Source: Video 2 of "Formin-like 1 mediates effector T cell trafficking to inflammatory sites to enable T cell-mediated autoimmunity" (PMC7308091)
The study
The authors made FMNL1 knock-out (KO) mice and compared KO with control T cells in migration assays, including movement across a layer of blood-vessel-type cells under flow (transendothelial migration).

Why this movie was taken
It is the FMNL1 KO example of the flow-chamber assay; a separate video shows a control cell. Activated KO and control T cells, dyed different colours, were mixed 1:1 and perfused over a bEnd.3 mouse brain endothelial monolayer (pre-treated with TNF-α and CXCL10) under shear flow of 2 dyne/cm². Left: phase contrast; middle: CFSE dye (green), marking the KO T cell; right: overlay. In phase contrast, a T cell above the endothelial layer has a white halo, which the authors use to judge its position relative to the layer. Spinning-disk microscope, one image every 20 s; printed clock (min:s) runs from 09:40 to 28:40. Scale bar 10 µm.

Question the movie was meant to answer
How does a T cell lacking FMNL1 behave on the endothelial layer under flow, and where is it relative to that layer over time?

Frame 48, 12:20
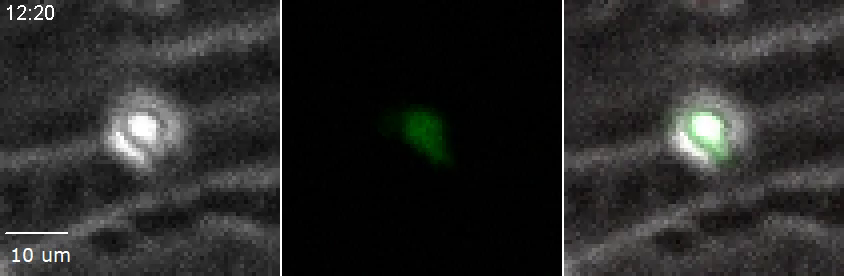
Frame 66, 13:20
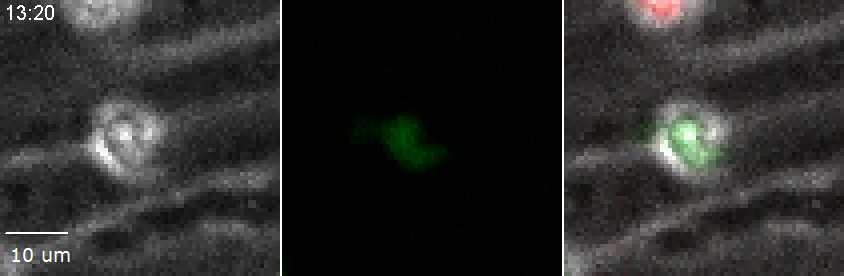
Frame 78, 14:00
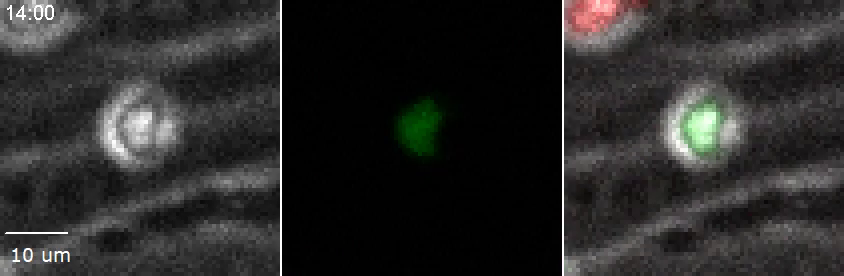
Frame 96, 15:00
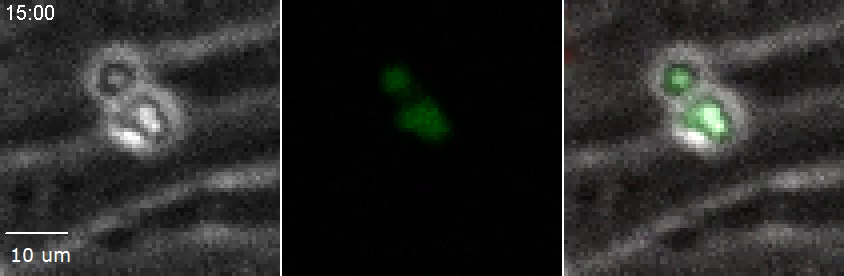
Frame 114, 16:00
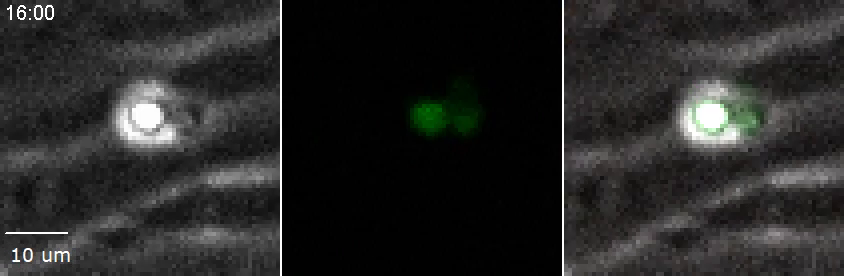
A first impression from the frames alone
Repeated partial entry without passage: the KO cell makes seven extensions, probably five of them under the layer, and withdraws all of them while its bulk stays on top. Seen in frames: dim, halo-free, often phase-dark CFSE-filled extensions form at 12:20-13:20, 14:20-15:00, 15:40-17:00, 17:40-19:00 and 20:40-22:40, and two shorter halo-flanked ones at about 20:00 and 24:40-26:00. The halo-ringed body never becomes dark as a whole. Established: the nucleus is usually the hardest part to move through a narrow gap. Inference: starting a crossing (adhesion, protrusion, entry of the front) is separable from completing it, and FMNL1 may serve the second. This is one cell, the nucleus is unlabelled, and depth is read only from the halo, so the assignment to FMNL1 and to the nucleus is not proven.

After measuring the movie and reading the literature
T cell pokes under vessel layer, never crosses
In one filmed immune cell lacking the protein FMNL1, a part of the cell apparently slid under a blood-vessel cell layer five times in about ten minutes and was pulled back each time, but the one normal cell filmed for comparison also pulled back once or twice before it crossed.

A T cell leaving the blood first pushes a thin front beneath the vessel lining and then has to bring its bulky nucleus after it. The first reader saw an FMNL1-lacking cell do the first part repeatedly without the second. No test here can say that FMNL1 loss causes this: there is one knock-out cell and one control in this assay, and the control speaks against it.

What is seen is firm. The film holds 58 real time points. In the one knock-out cell, five clear extensions are dim in dye and lack the bright halo of a cell above the layer, starting at about 12:40, 14:20, 16:20, 18:00 and 20:40. The same five appear at all nine threshold settings tried. At their largest they hold a quarter to a third of the dye and reach 11-18 um. All five are withdrawn, the body never loses its halo as a whole, and no further halo-free extension forms from 23:00.

Some details need trimming. The extensions are halo-free rather than reliably dark. The northern lobe at 15:00 is haloed, so is probably above the layer then. The two extra short extensions are weak and never pass the halo-free test.

That the extensions lie under the layer is inferred, mainly because the control makes the same kind just before crossing. The nucleus is unlabelled.

The control puts out a halo-free extension at 1:40-2:20 (12 of 12 settings), draws it in, pushes again at 3:20-3:40 (8 of 12), draws back, and crosses in another direction by 5:40. A dim rim persists between the two, so they may be one probe. Either way, withdrawal is not peculiar to the knock-out. Figure 4A starts at 4:00 and omits this.

The paper already draws the main conclusion from many cells: initiation is normal, completion falls, and fewer nuclei lie below. Figure 4B shows three of these five extensions. In Video 4 a labelled nucleus stops at a constriction and the cell backs out; the control passes. The paper gives no count of attempts, lifetimes or withdrawals.

The nearest known work shows myosin-IIA-deficient T cells with multiple protrusions and the body left above in the same assay. Wild-type T cells also send many protrusions across brain endothelium before the nucleus. What is left is a live count in one cell. Counting probes per cell in the authors' recordings, with both genotypes in one chamber, would settle whether FMNL1 loss makes cells give up and retry.

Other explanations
1. Repeated, withdrawn probing is normal and not FMNL1-specific (about 60% for the withdrawals themselves). For: 1 of 1 control cell draws back from 1:40-2:20 and, less surely, from 3:20-3:40, then crosses at 5:00-5:40 in another direction. If one probe in three succeeds, five failures in a row occur by chance about 13% of the time. Wild-type T cells send many protrusions across brain endothelium before the nucleus. Against: the second control probe is missed in 4 of 12 settings, and in the strict test of a check only 2:00 passes; between the two, a dim rim stays (9-13% of dye), so they may be one probe that shrank and regrew (one failure, one success). 2. Thin sheet on top of the layer (about 15%). For: depth read from phase only. Against: matching control; narrow tongues 16-18 um away without a halo. 3. Locally impermissive endothelium (about 25%, can coexist). For: the two cells were filmed in different fields. Against: directions differ between probes. 4. Imaging artefact (<5%). Dye unsaturated, maximum 70-123; episodes last 2-6 real time points; background registration has two outliers and 2-3 um late shifts, too small to create the shapes.

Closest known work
Nearest: PMC3777879 (opened). MyoIIA-KO T cells on bEnd.3 under flow insert projections while the body stays above; more cells have multiple long protrusions and nuclei above. Same assay and failure; differs in protein, in protrusions scored in 20 min images, and in being called stuck, with inability to retract only speculated. PMC8121105 (opened): wild-type T cells send numerous protrusions into and across brain endothelium before nuclear insertion; crawling involves protrusion extension and retraction. No FMNL1; counts from EM. PMC6158313 (opened): mDia1-depleted B leukaemia cells initiate but fail to complete; no attempt counts in the passages read. PMC11486666 (opened, keyword passages only): FMNL1 and the nucleus in confinement; no endothelial probe counts there. The 2017 Ena/VASP PNAS paper was not opened. Left as new: only the live count and timing of five withdrawn probes in one FMNL1-KO cell.

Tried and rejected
Repeated frames as false evidence: collapsed to 58 time points. Threshold dependence: KO count stable at 9 of 9 settings; control count varies, 2-4 runs, and some settings also flag the cell after it has crossed (6:20-7:00), which is not a probe; the last control time points near the image top could not be segmented. Phase darkness as an independent depth test: too small a difference. Dim area alone: includes blur near the bright control core, so the phase criterion and outer band were used. Shared pore: probe bases differ, but drift estimates fail at two points, so no pore map is claimed.

